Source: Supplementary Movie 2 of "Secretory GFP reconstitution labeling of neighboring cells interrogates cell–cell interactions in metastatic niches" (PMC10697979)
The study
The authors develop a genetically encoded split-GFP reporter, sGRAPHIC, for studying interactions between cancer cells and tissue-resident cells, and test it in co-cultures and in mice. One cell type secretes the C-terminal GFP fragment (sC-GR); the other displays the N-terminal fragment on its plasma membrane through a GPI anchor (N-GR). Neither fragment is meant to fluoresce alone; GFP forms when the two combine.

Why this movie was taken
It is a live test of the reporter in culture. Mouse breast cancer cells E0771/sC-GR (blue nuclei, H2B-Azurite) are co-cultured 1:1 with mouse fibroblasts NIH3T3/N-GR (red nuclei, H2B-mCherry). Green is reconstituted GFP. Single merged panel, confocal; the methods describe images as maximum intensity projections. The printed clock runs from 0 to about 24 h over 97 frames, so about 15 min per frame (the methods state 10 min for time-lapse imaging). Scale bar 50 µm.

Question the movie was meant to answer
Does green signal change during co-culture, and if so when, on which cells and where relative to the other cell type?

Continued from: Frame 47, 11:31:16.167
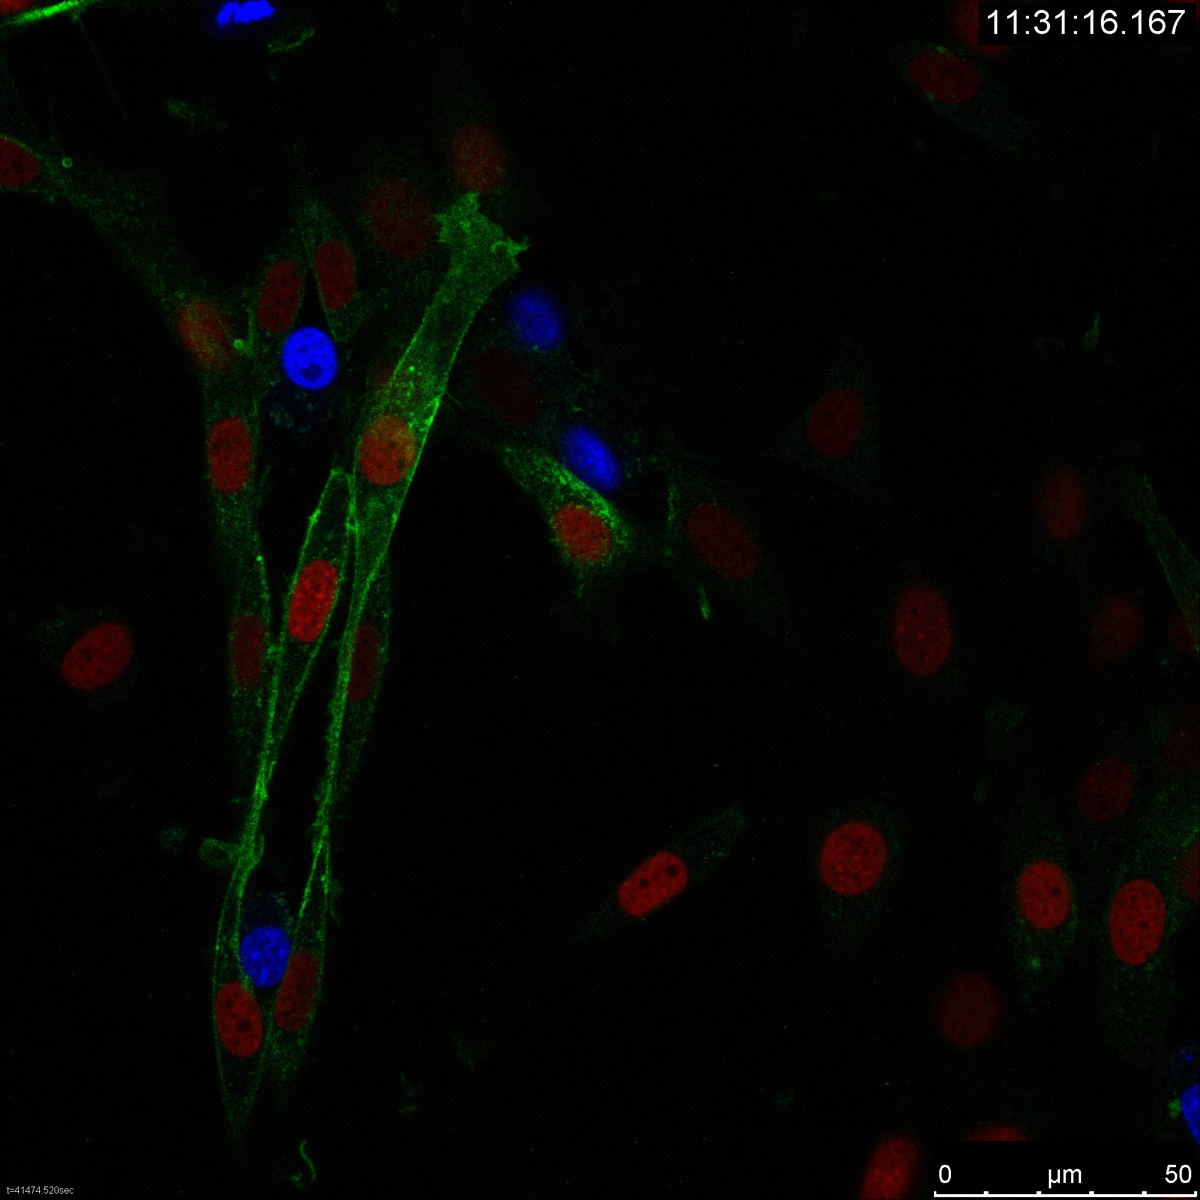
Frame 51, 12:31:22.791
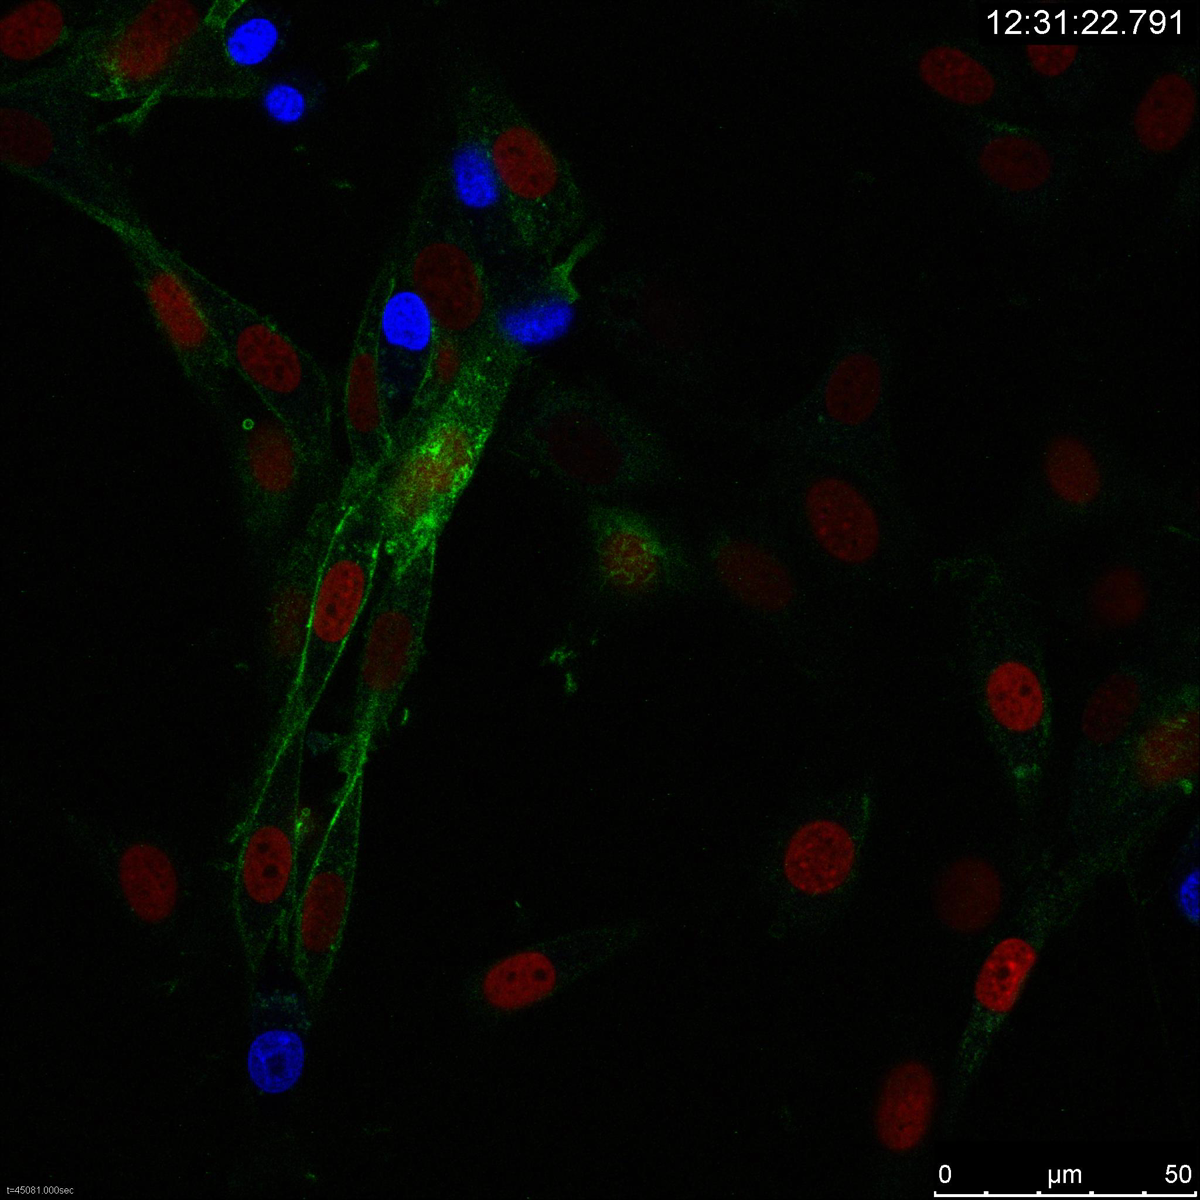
The cancer cells keep exchanging fibroblast partners, and the GFP label follows with a lag. One daughter of the earlier division crosses the long fibroblast's lamella between 11:46 and 12:16, its nucleus overlapping the labelled membrane, and settles against a fibroblast that was nearly dark. That fibroblast now carries faint haze and grains, probably from new capture, though overlapping lamella could contribute.

The other daughter leaves the fibroblast it had been labelling. There GFP loses its bias toward the contact side and gathers around the nucleus, consistent with endocytosis of captured reporter, although cell rounding or a focus shift could look similar.

The long fibroblast narrows its front and concentrates GFP in bright folds and grains around its nucleus, suggesting retraction with membrane folding or internalisation rather than abrupt new capture. At the bundle's other end, a cancer cell exits while the fibroblasts move the opposite way, still outlined. Where it had been, the corpse's compact chromatin reappears at 12:01 in labelled membrane, then dims again, so it had changed depth rather than been degraded.

Another cancer cell divides at the field's edge. Near the distant cancer cell, a grainy GFP-labelled fibroblast appears, perhaps already labelled when it moved into view.

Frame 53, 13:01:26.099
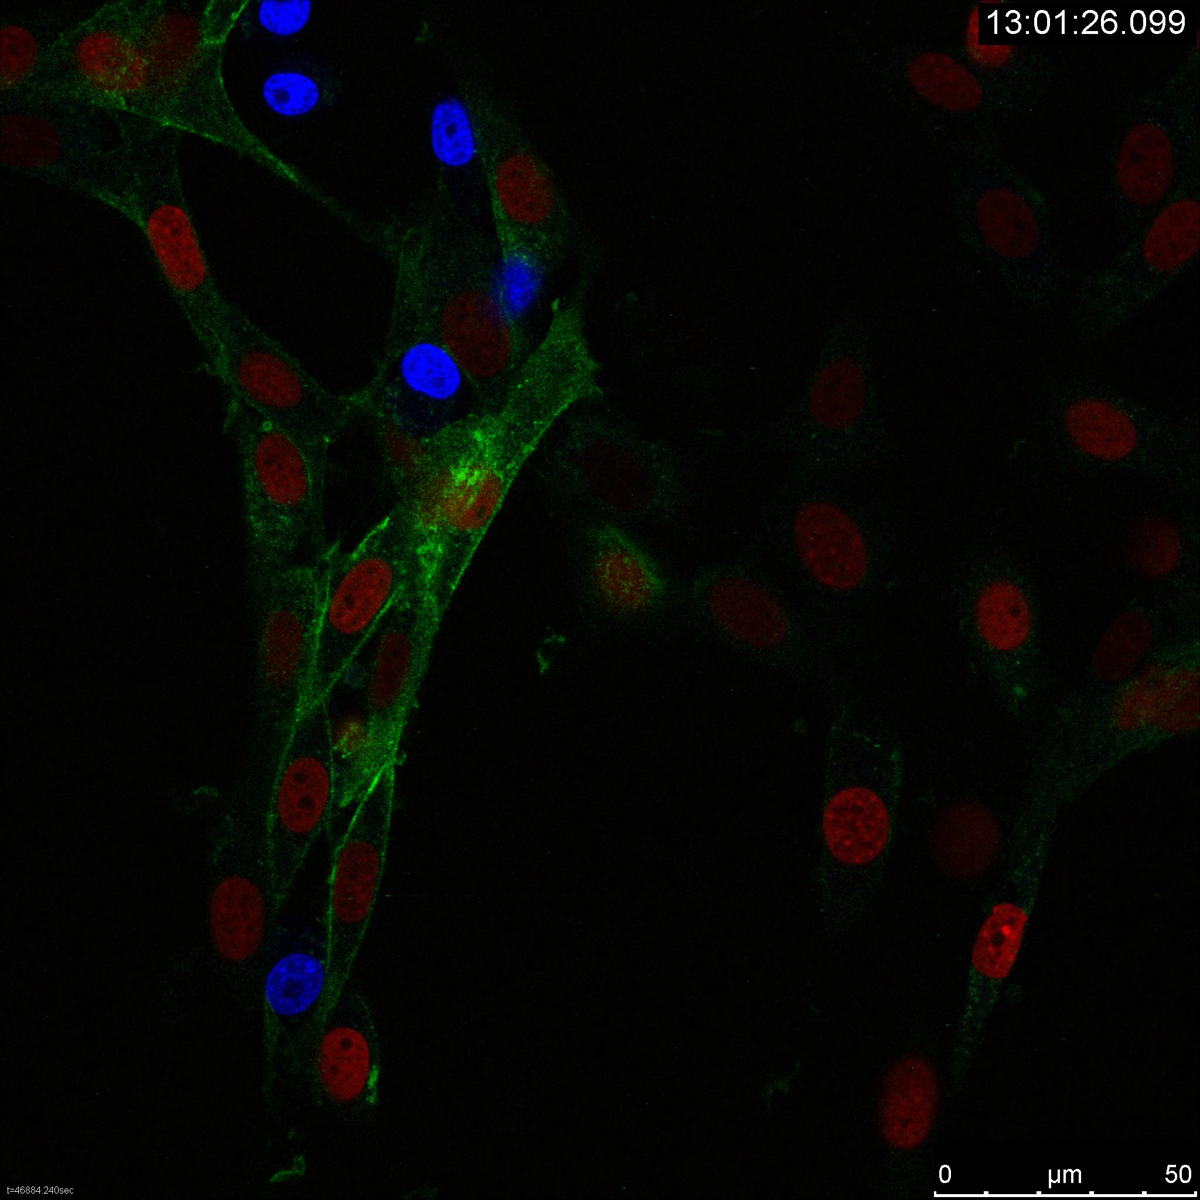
The labelled fibroblasts reorganise faster than GFP can accumulate, so much of this interval's change is probably redistribution of membrane that already carries it. The long fibroblast reverses its retraction: a small tip fans out by 12:46 and is a broad, evenly labelled lamella by 13:01, while folds or grains remain near its nucleus. Unfolding of existing membrane explains that better than sudden capture. A labelled fibroblast from the neighbouring group also extends a thin process to the bundle, and shorter bridges join the two.

At the bundle's other end, the cancer cell that had left turns back about 15 µm. Two nearly dark fibroblasts approach it, one moving roughly 30 µm by 12:46, probably as its trailing tail retracts. That fibroblast gains a bright patch by 13:01, but on the side away from the cancer cell, so gathered membrane or picked-up debris is as likely as capture.

The fibroblast abandoned by the cancer-cell daughter keeps its perinuclear grains, again showing that label outlasts contact.

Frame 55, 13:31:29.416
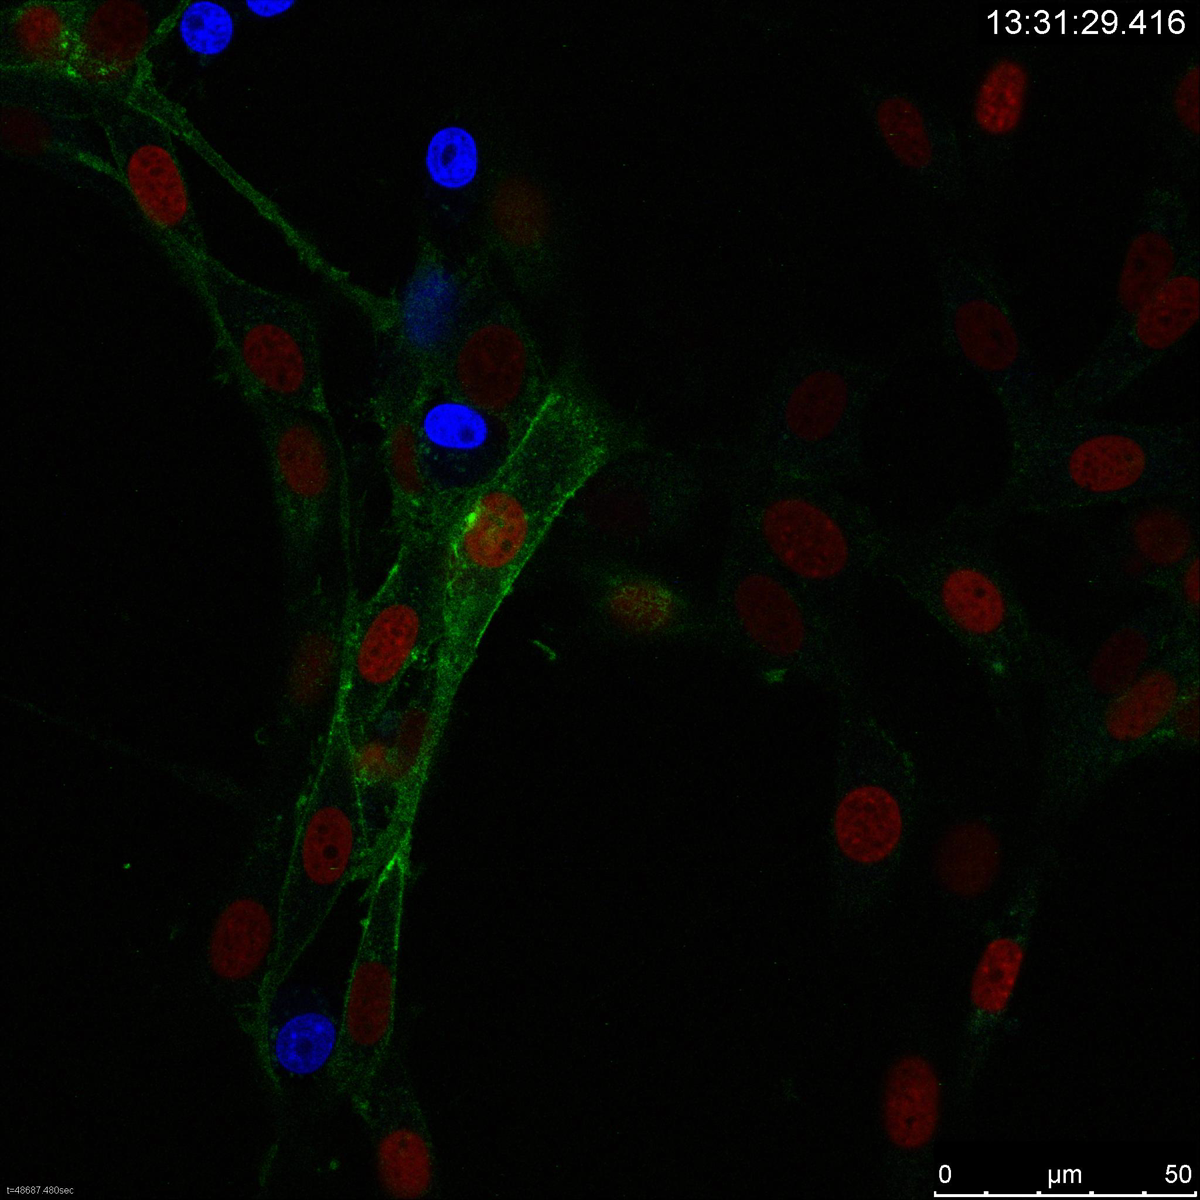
The fibroblast bundle is sliding away from the neighbouring group, so the GFP label is again redistributed more than gained. The two fibroblasts at the bundle's far end advance about 20 µm, the rear one drawing nearly level with the cancer cell there. The process bridging the two groups becomes a thicker, straight cable with a small foot, probably under tension.

The long fibroblast pulls its front back and its scattered folds condense into a compact patch beside the nucleus, while its edges stay labelled. This fits internalised reporter gathering near the nucleus, though residual folding remains possible. The far-end fibroblast's bright patch has gone by 13:16, favouring gathered membrane or debris over capture.

A defocused cancer cell moves about 17 µm toward the cable's foot, probably over the fibroblasts; the fibroblast it leaves dims in both GFP and H2B-mCherry, suggesting a focus change rather than reporter loss. Another cancer cell approaches the neighbouring group, where GFP grains brighten, from uptake or refocusing. Distant fibroblasts remain faint.

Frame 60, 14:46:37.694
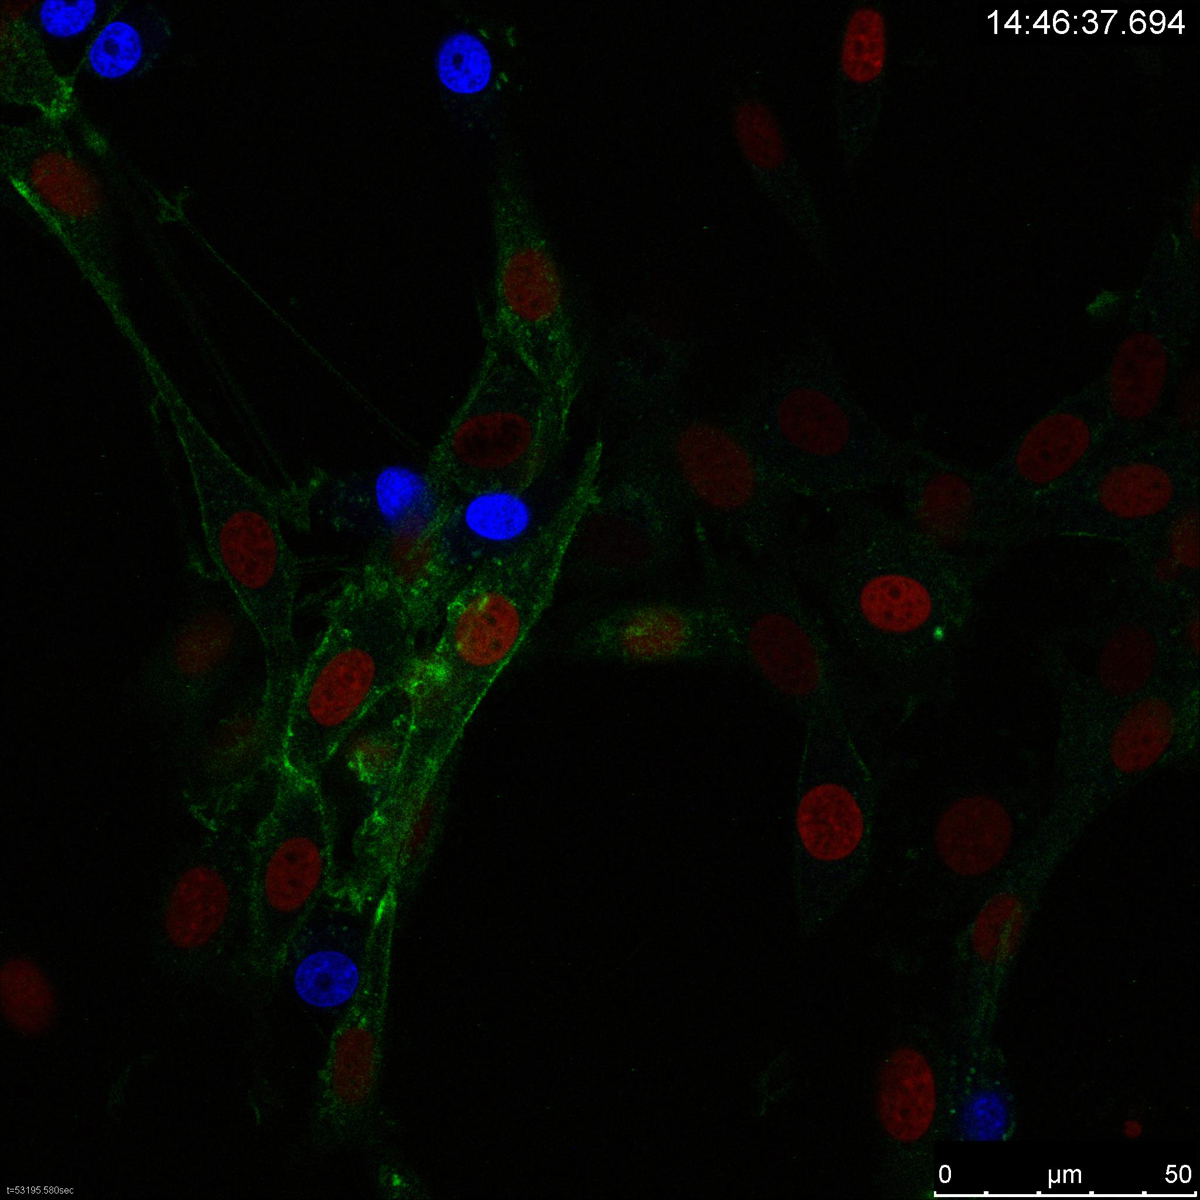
The fibroblast bundle is contracting and its tethers are giving way, so GFP mostly reports membrane being remodelled. The cable to the neighbouring group bulges by 14:01, thins after 14:16 and is only fine labelled threads by 14:46, as expected of a retracting process leaving membrane tethers. Within the bundle, smooth edges become ragged folds and grains, while the long fibroblast's front narrows to a spike. Crumpling and uptake both fit; new capture may add to it.

The defocused cancer cell travels about 36 µm, past the cable's former foot, to settle beside another cancer cell among labelled fibroblasts. The dimmed fibroblast it left regains both GFP and H2B-mCherry, confirming a focus change rather than reporter loss. The far-end cancer cell turns back into the bundle.

A new cancer cell enters the distant area by 14:46 beside a fibroblast with faint, streaky GFP. Nearby grains could be its own autofluorescence, and the contact is too recent to credit with that labelling.

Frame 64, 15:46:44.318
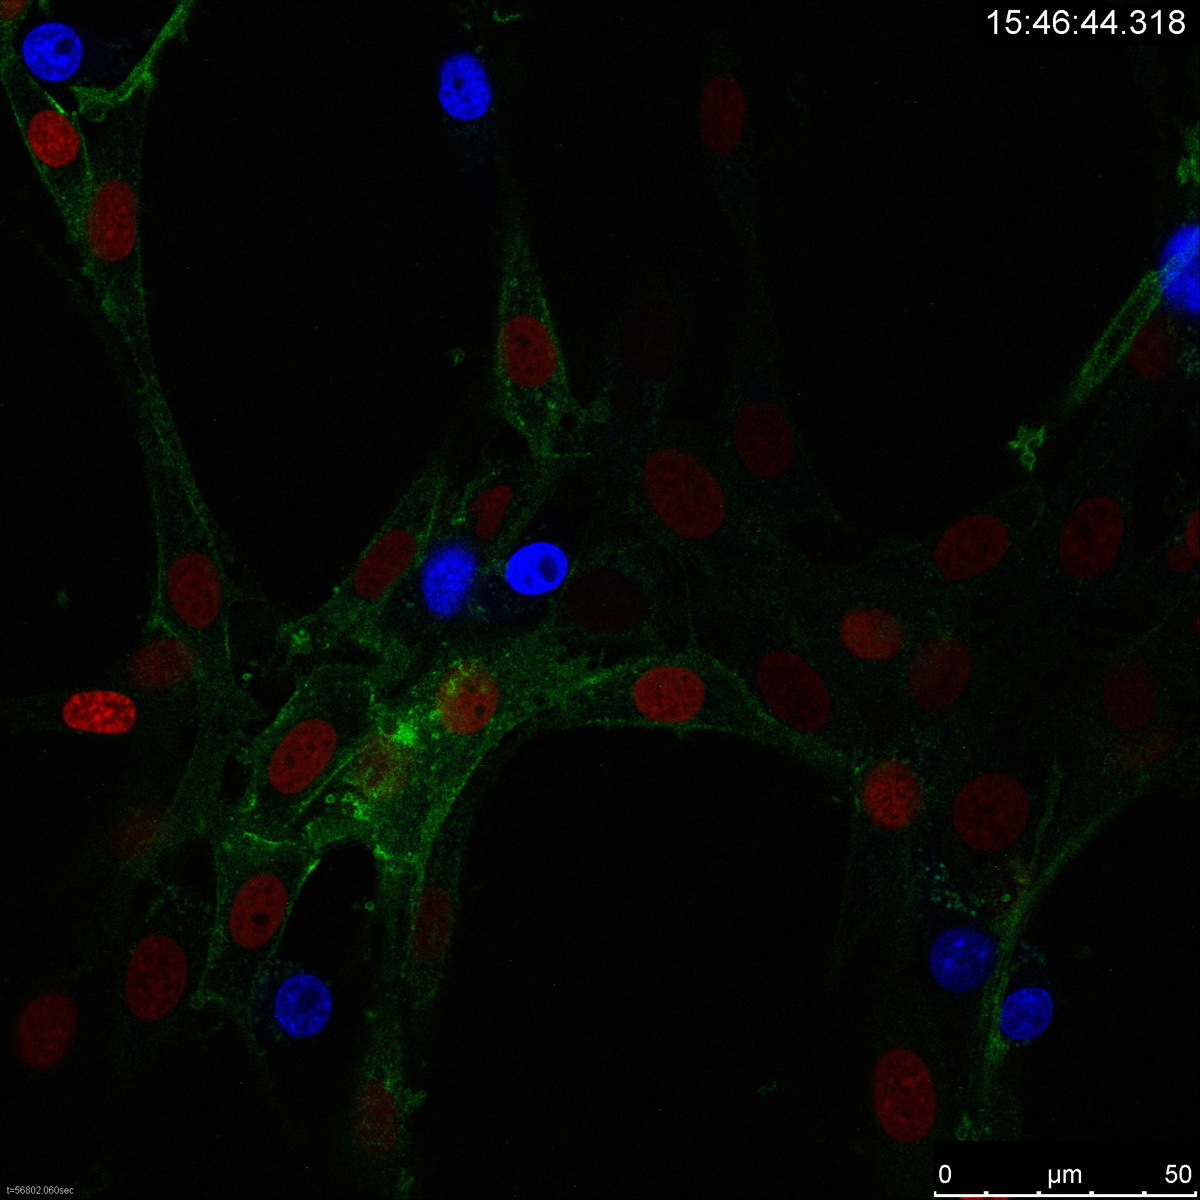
The labelled fibroblasts re-spread and join into a continuous sheet, so GFP folds smooth out: a reversal of the earlier crumpling rather than a burst of capture. The long fibroblast withdraws its spike by about 15:16 and meets the grainy-GFP fibroblast beside it. Together they span an arched free edge, probably under actomyosin tension. A bright perinuclear patch persists, and ring-shaped GFP bodies about 2 µm wide appear nearby, suggesting macropinosomes, though blebs from a retracting edge would look similar.

A fibroblast just above the central cancer cells has condensed chromosomes by 15:01, is in metaphase at 15:16 inside a thin GFP outline, and by 15:31 has split its chromatin into two compact masses about 11 µm apart. Its upper neighbour then pulls away, still labelled. Both cancer cells shift 12 to 19 µm together and remain rimless.

In the distant area, a second cancer cell joins by 15:16, and the streaky fibroblast process between them brightens; capture or refocusing could explain this. Nearby grains also emit in the Azurite channel, favouring autofluorescence. At that area's outer edge a strongly GFP-labelled fibroblast process enters by 15:16 and another cancer cell by 15:31, so this label came in ready-made. A fibroblast arriving elsewhere, away from cancer cells, shows almost no GFP.

